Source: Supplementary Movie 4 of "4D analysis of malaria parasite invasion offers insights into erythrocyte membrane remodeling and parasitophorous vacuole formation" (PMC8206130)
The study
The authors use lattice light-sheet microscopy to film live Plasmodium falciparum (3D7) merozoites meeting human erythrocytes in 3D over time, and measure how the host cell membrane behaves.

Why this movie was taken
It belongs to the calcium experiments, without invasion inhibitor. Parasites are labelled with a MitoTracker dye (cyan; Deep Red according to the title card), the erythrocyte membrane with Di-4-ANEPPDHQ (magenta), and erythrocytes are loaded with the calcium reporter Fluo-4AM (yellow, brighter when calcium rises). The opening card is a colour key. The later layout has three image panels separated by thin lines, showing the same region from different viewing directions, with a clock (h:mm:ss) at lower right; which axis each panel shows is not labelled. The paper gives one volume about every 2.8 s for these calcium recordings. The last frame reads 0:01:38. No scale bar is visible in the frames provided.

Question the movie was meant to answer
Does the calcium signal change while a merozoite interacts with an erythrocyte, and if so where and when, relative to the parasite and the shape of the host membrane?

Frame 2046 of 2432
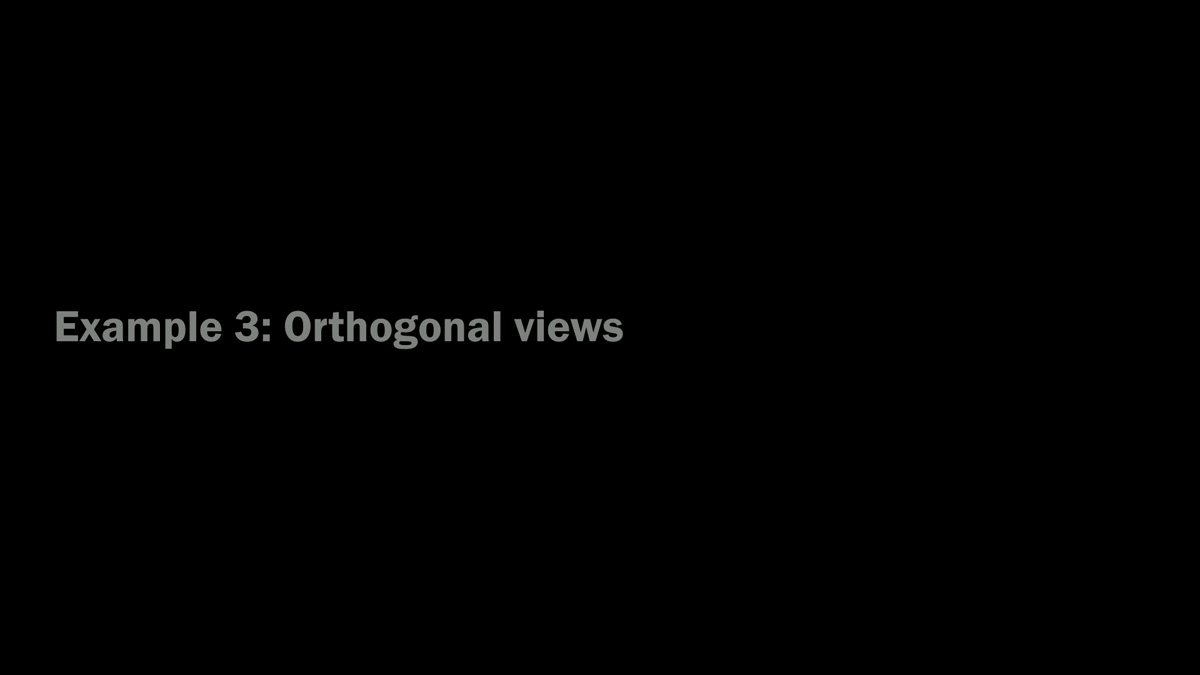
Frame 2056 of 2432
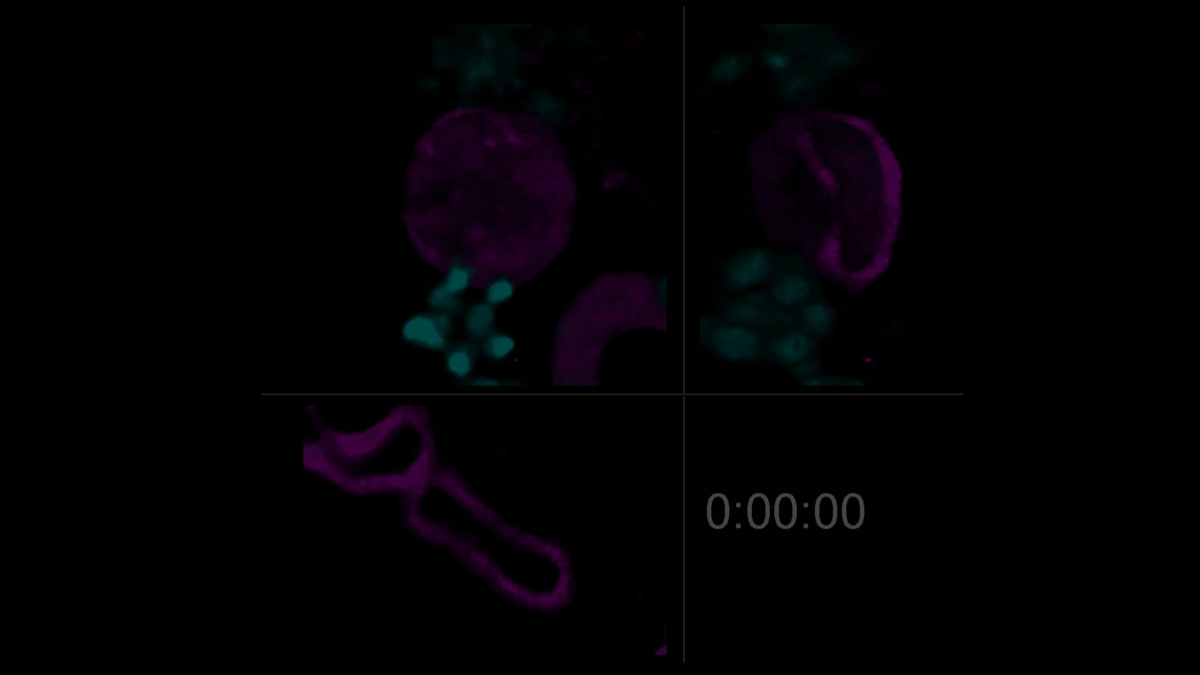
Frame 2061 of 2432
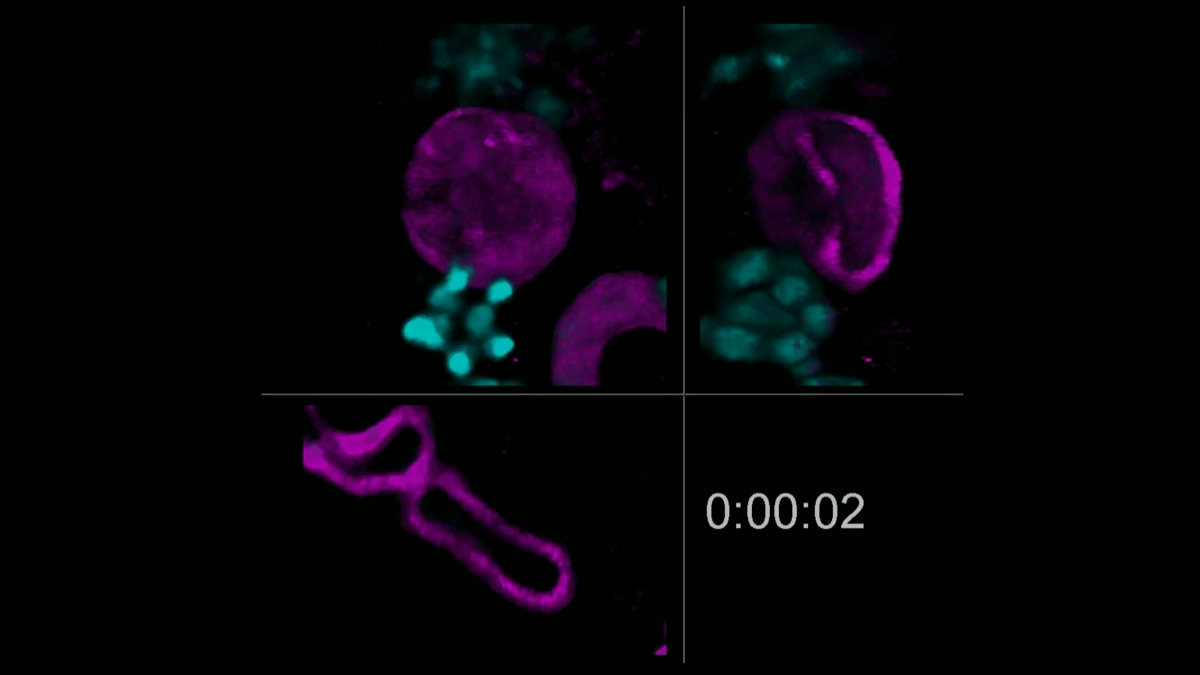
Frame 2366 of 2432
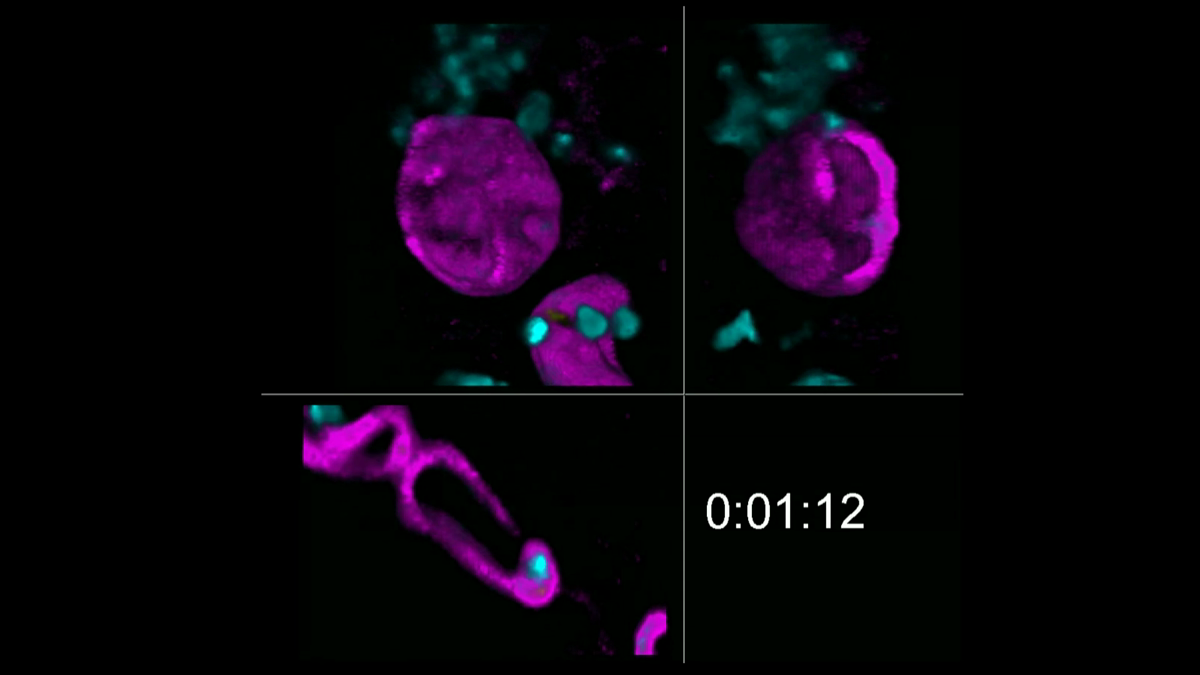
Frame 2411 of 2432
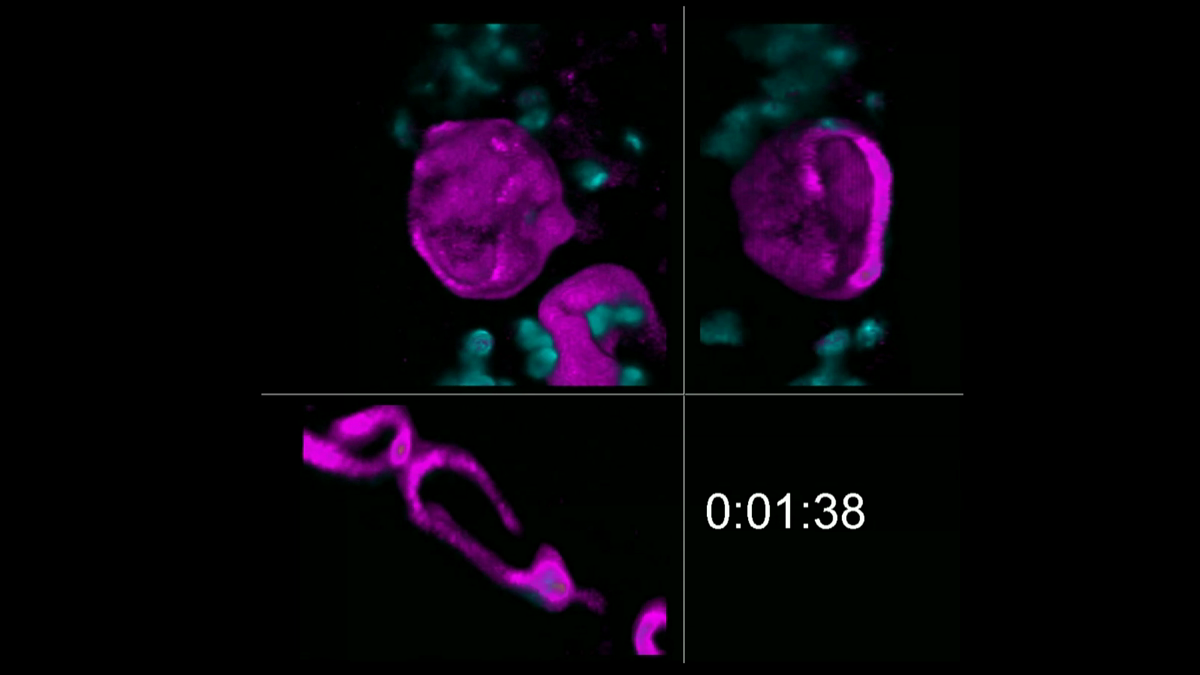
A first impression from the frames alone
A second, delayed Fluo-4 signal appears with the enclosed parasite, on its outward side. Seen: the first spot lies at the host membrane on the parasite's inner side at 0:40 and is absent from the section by 0:46 (note 12). A weaker Fluo-4 patch is then present inside the Di-4-ANEPPDHQ-bounded compartment at 1:12 and still at 1:38, on the other side of the parasite, peaking near 1:24 (note 13). The main host interior stays dark. Inference: this is not simply the first spot lingering. It could be host cytosol carrying Fluo-4 trapped with or taken up by the parasite, calcium-rich outside fluid plus dye sealed in the vacuole, a parasite calcium rise during sealing, or the same object turning back into the section. A second calcium phase after entry would differ from the single spike at contact that the movie title describes.

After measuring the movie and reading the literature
Late calcium-colour patch beside one enclosed malaria parasite
In one filmed invasion, a faint patch in the calcium-dye colour does appear beside the parasite after it is enclosed, but similar colour also appears where two other cells touch, and the tests needed to call it a second calcium signal cannot be run on this movie.

The tests that would decide this cannot be run here: a red cell with membrane dye only, imaged in the Fluo-4 window, and the Fluo-4 total over the whole vacuole volume. What follows concerns one invasion.

Seen. When the merozoite attaches, a bright spot marks the contact in the section at 0:40 and 0:43 and is gone at 0:46. After faint blips at 0:55 and 1:00, a weaker patch lies beside the enclosed parasite in 11 of 11 volumes from 1:09 to 1:38, peaking at 1:24 with a third of the first spot's signal. A strict colour test with no false hits in sampled frames of Movies 1 and 10 confirms yellow at 1:24, but only in that 1 of 9 late volumes tested; the others are weak.

Not special to the vacuole. In the same panel, two touching red cells give yellow of similar strength, before the flux and up to the last volume, and a neighbouring cell is brighter. Nine of 11 late peaks do not exceed the junction's maximum. At 3 entered parasites in Examples 1 and 2 the strict test finds nothing, although it would miss a weak patch. Their whitish look is no evidence, because Movie 1, without Fluo-4, looks the same.

Cause, untested. Membrane-dye leakage is my leading inference (about 45%). Fluo-4 is collected at 525/50 nm, and the paper uses the membrane dye's 500-580 nm light to map cholesterol. Cholesterol moves the dye's emission that way, and the paper's plot shows this at the vacuole membrane after entry. Against it: the patch sits inside the compartment, bright host membrane nearby is not yellow, two volumes exceed the junction, and Examples 1 and 2 show no strict hit. Leftover Fluo-4 is nearly as likely (about 42%): the enclosed parasite spins and oscillates, so an apical spot or trapped cytosol could re-enter the section. The XY panel cannot check this, since it misses even the bright spot at 0:43. A true second calcium rise stands at about 7-8%.

In the source, the passages read and Figs 1, 3, 4, 5 and Supp. Figs 2 and 3 show one flux and no late patch; Fig. 3a ends at +17 s, before it begins. No open paper found describes a second vacuolar phase. The patch is real in the pixels, but it does not challenge the single-flux account.

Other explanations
1) Residual Fluo-4 signal: the apical spot moving back into the section, or host cytosol/dye trapped beside the parasite. About 42%. For: the paper reports spinning after sealing and Fig. 1g shows the enclosed parasite oscillating by roughly 0.3 um; the patch changes up to 2.7-fold between adjacent volumes (46 to 124); the neighbour cell's thin interior is also yellow. Against: no volume measurement; the XY panel cannot give one, since at 0:43 it reads 11 while the section reads 251.
2) Genuine second calcium rise (vacuole lumen or parasite): about 8%. For: starts ~26 s after the contact spot is last seen and lasts to the end. Against: one event, no calcium-specific control, mostly junction-level intensity, blips already at 0:55-1:00, 0 of 3 on the strict test in Examples 1-2.
3) Rendering or compression alone: 5%. It explains whitish parasites in 3D views (Movie 1). The 1:24 pixels are not explained by it; for the eight weaker volumes tested it is less firmly excluded.

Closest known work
Nearest opened: PMC8206130 (source). Same event and dyes, single contact flux, cholesterol-rich vacuole membrane; what is left over is only an unexplained late patch in one section.
PMC2816683 (opened, passages): Fluo-4 loaded into the parasites, cytosolic calcium falls on attachment before invasion; different compartment, no late rise in the passages read.
PMC5802044 (opened, passages): Di-4-ANEPPDHQ emission and cholesterol; no parasites.
PMC4687929 (opened, passages): deformation and signalling; nothing on a late vacuole signal there.
PMC5349848, PMC10569788 (search abstracts only): RH5 complex and basigin.
No hit in checks describes a second vacuolar Fluo-4 phase; only open papers were searched.

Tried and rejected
Whole-volume check through XY and YZ: XY misses even the bright spot at 0:43, and YZ is dominated by fixed layout pixels. Colour unmixing in Examples 1-2: residuals 44-194 at entered parasites, but up to 245 in Movie 1 without Fluo-4, partly captions and clipping; Movie 10 likewise. Replaced by the strict test: no false hits in Movies 1 and 10, and no hit at the 3 entered parasites of Examples 1-2, although it also misses 8 of 9 late volumes in Example 3 and scattered hits occur elsewhere. A script crashed and was rerun. Frozen frames in the label pause were not counted as volumes. Category "artefact" is the leading inference, not a demonstrated result.

